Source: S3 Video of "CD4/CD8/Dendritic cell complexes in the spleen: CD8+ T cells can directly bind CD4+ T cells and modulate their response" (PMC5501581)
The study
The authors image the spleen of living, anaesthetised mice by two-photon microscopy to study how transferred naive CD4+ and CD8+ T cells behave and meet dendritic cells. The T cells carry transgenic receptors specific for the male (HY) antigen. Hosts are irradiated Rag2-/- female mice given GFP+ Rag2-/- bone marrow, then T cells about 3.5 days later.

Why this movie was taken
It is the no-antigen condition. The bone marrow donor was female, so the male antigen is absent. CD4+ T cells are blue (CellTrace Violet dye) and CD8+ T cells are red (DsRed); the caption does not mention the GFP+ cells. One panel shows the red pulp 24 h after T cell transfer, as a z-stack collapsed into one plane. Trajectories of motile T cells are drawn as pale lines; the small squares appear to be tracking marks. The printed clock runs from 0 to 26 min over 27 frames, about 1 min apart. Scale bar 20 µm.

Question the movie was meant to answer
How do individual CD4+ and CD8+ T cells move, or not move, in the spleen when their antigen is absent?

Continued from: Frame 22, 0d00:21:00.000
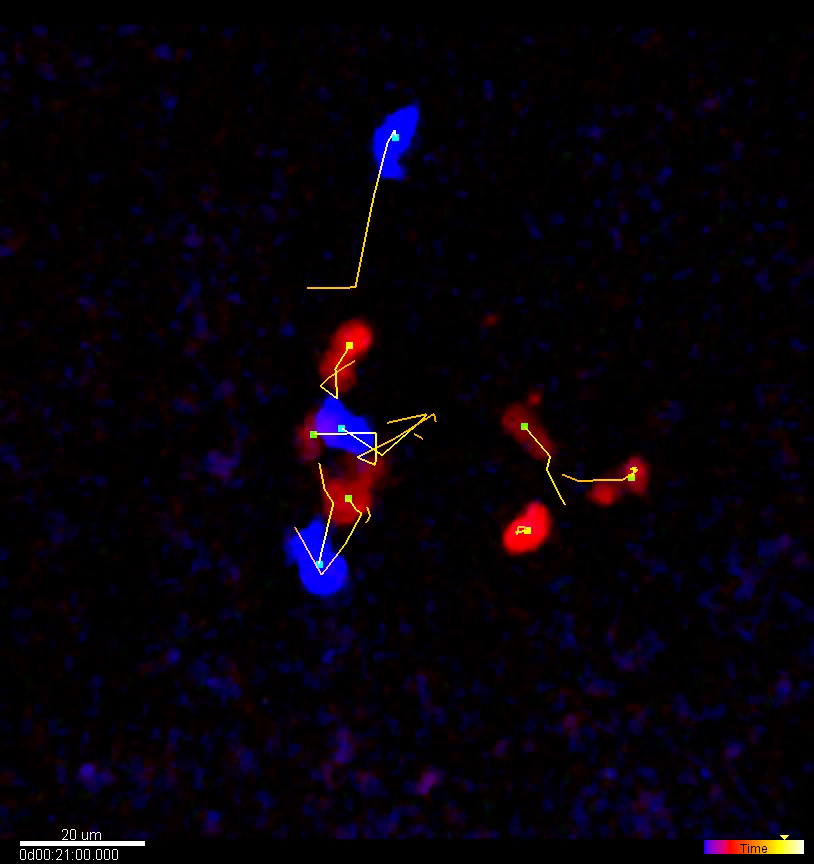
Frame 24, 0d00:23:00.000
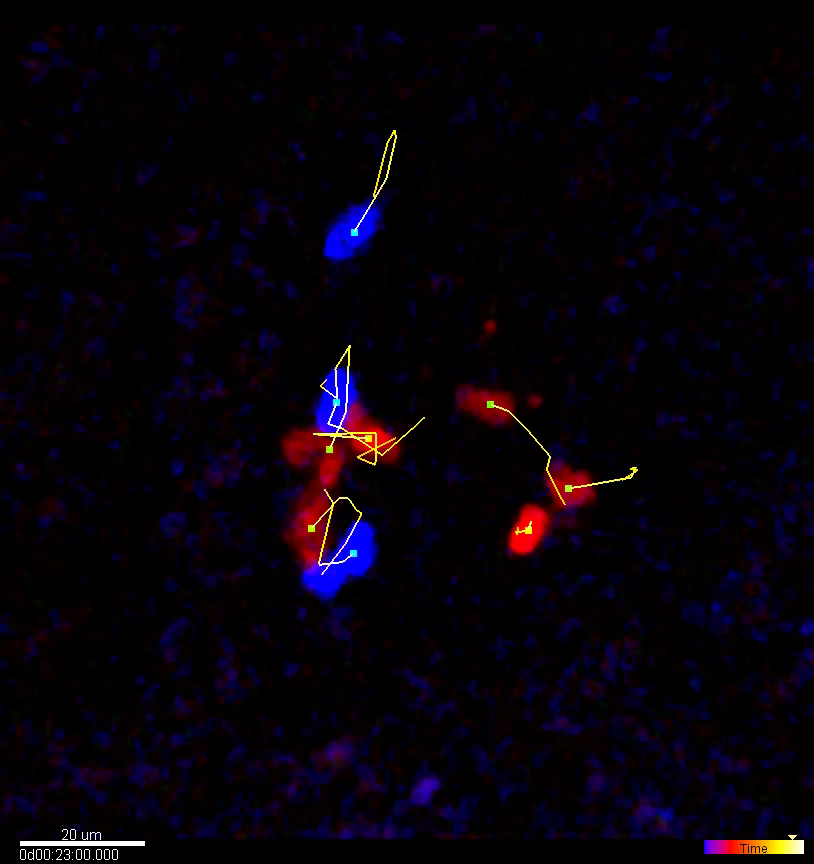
The runner CD4+ cell reverses after its short pause. It roughly retraces its last route for about 7 and then 10 µm back toward the other T cells, re-elongating as it accelerates. Without antigen, this could be spontaneous repolarisation, with the tissue offering few routes, or a cue drawing it back. In lymph nodes and microchannels, antigen-independent T cell pauses coincide with brief calcium signals, and Orai1 channels promote them (PMC5747518); nothing here reports calcium.

The dim far-side CD8+ cell also turns back, about 8 µm then 2 µm. Its two lobes merge into one body midway, so CD8+ cells probably squeeze through gaps too, and part of its fast step is the body reuniting. The bright CD8+ cell nearby briefly stretches toward it, then shortens with almost no net displacement.

In the centre, the upper CD8+ cell elongates and plunges roughly 10 µm past the CD4+ cell, which shifts only a few micrometres. Several DsRed+ profiles then adjoin and one mark drops out midway, so CD8+ identities may have swapped. The lower CD4+ profile stays two-lobed, which leans toward two adjoining cells.

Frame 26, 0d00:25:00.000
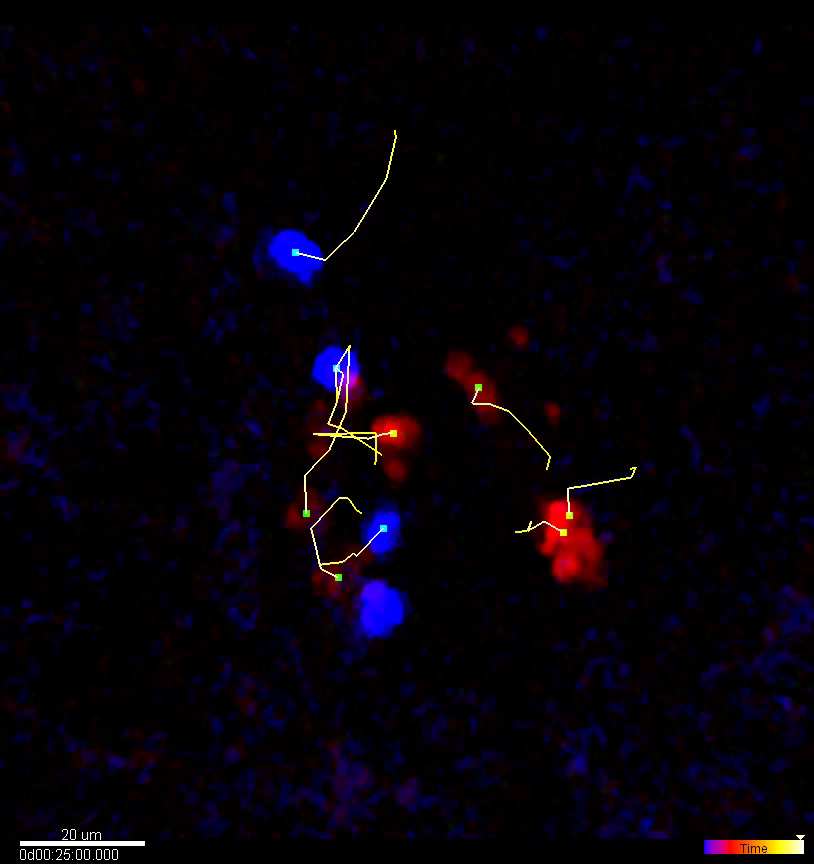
The T cells loosen their contacts again, and the CD4+ runner shows how it chooses a direction. It moves about 6 µm, splays into a forked shape with competing protrusions, then goes about 5 µm off its former line and rounds up where one of them pointed. Probably one actin-rich front won while the other retracted, perhaps at a junction in the meshwork. This steering needs no antigen.

The two-lobed lower CD4+ profile separates in the last minute into bodies about 13 µm apart, settling that it was two cells. The upper CD4+ cell moves about 5 µm away from the CD8+ cells, briefly extending a side lobe before compacting.

Two dim CD8+ cells travel roughly 10–12 µm along the lower side of the group and fade to about half, which may mean that they or the tissue shifted in depth. At the far side, the bright CD8+ cell shifts about 6 µm and merges in projection with its dim neighbour, so their identities are again uncertain. About half of that shift is shared with the small DsRed+ fragments nearby, so the cell itself has probably crawled only a few micrometres.

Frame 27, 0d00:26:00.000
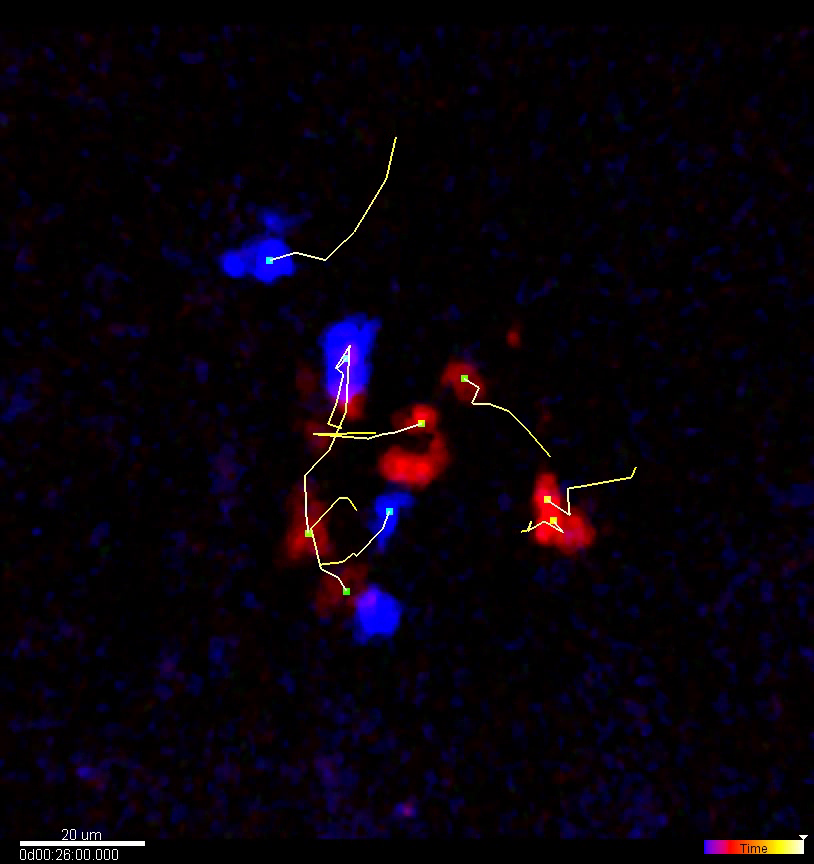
The T cells end the movie as they began, reshaping and crawling without antigen, though this last minute is more shape change than travel. The CD4+ runner advances about 4 µm beyond its turn and pushes a rounded lobe ahead, probably through another constriction; a faint CellTrace Violet patch lies to one side, either a retracting protrusion or a fragment. The upper CD4+ profile lengthens from about 8 to 14 µm while its mark moves only 2 µm. Its area roughly doubles, so a second CD4+ cell from another depth may overlap it, unless one cell has spread. The smaller central CD4+ cell narrows and hooks toward the CD8+ cells.

The central DsRed+ signal curls into a C, either one CD8+ cell bending around an unlabelled obstacle or two cells adjoining, so its 4–5 µm tracked step is uncertain. One of the two faded dim CD8+ cells brightens and elongates, so its fading was temporary. The far-side CD8+ pair stays merged in projection.

Over 26 minutes, both lineages alternate dwelling with crawling, and most contacts stay transient, consistent with no antigen-driven arrest.

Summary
Transferred HY-specific T cells crawl through the splenic red pulp in an intermittent, apparently cell-autonomous way, probably by actin-driven protrusion and rear contraction. From 0 to 4 min, CD4+ and CD8+ cells reshape and move in different directions at several micrometres per minute, far too slow for free carriage in blood. Small DsRed+ fragments show that the tissue itself drifts about 1 µm per minute, and about 9 µm in all near the cells, so only larger or divergent steps are cell motion. The outlying CD4+ cell shows the full range: a 17 µm run by 4 min, a long dwell until about 15 min, about 23 µm of travel between 17 and 19 min, then a reversal after 21 min and a turn through a forked shape by 25 min. CD8+ cells also alternate between shuttling and reshaping, though one far-side bright cell stays within a few micrometres from about 15 to 23 min. Between 6 and 25 min, CD4+ and CD8+ cells repeatedly overlap and part, so the centre disperses and re-forms. Most cells stay within the same few tens of micrometres. Overlap makes several identities uncertain, and contact cannot be proven in a collapsed stack.

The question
Without their antigen, individual CD4+ and CD8+ T cells keep moving in a stop-and-go manner: none is clearly arrested throughout, and even slow cells turn or stretch. The CD4+ runner (0–4, 17–19 and 21–26 min) and the CD8+ cells that abut by 4 min and separate by 8 min show this best. The central CD4+–CD8+ overlap at 13 min has ended by 15 min. The movie answers the question partly. Motility is clear, but few cells, one field, track swaps, tissue drift and 1-min sampling prevent a reliable lineage comparison. It contains no antigen-bearing control and no discernible dendritic cells, so alone it cannot show what antigen changes. In the study's antigen-bearing movie at 4–6 h (S5), one CD8+ cell stays at a GFP+ dendritic cell for about 50 min, far longer than the clear central overlap here, but the time after transfer also differs.

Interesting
1. The CD4+ runner turns back toward the group after 21 min. It ends about 5 µm from its starting point in the image, but roughly 10–14 µm from it once tissue drift is allowed for, having been about 20 µm away. This could reflect confinement by tissue paths, an attractive cue, or chance. In normal spleens most red-pulp T cells are nearly stationary and the motile ones follow perivascular stroma (PMC7237890). The reversal is clear, the cause a guess. Test: label vessels and stroma, track in drift-corrected 3D for longer, and block chemokine signalling through Gi.

2. T cells repeatedly become two-lobed and rejoin (the runner at about 3 and 18 min, a CD8+ cell at about 22 min), probably squeezing through gaps. I am moderately sure for the runner and less sure for the CD8+ cell. Test: faster imaging with nuclear and matrix labels, and myosin II inhibition.

3. CD4+ and CD8+ cells keep regrouping centrally without antigen, which could mean a local adhesive or chemokine niche, or simple crowding. The regrouping is fairly clear in projection, the niche speculative. Test: compare overlap rates with randomised 3D tracks, add macrophage and dendritic cell labels, and block integrins.

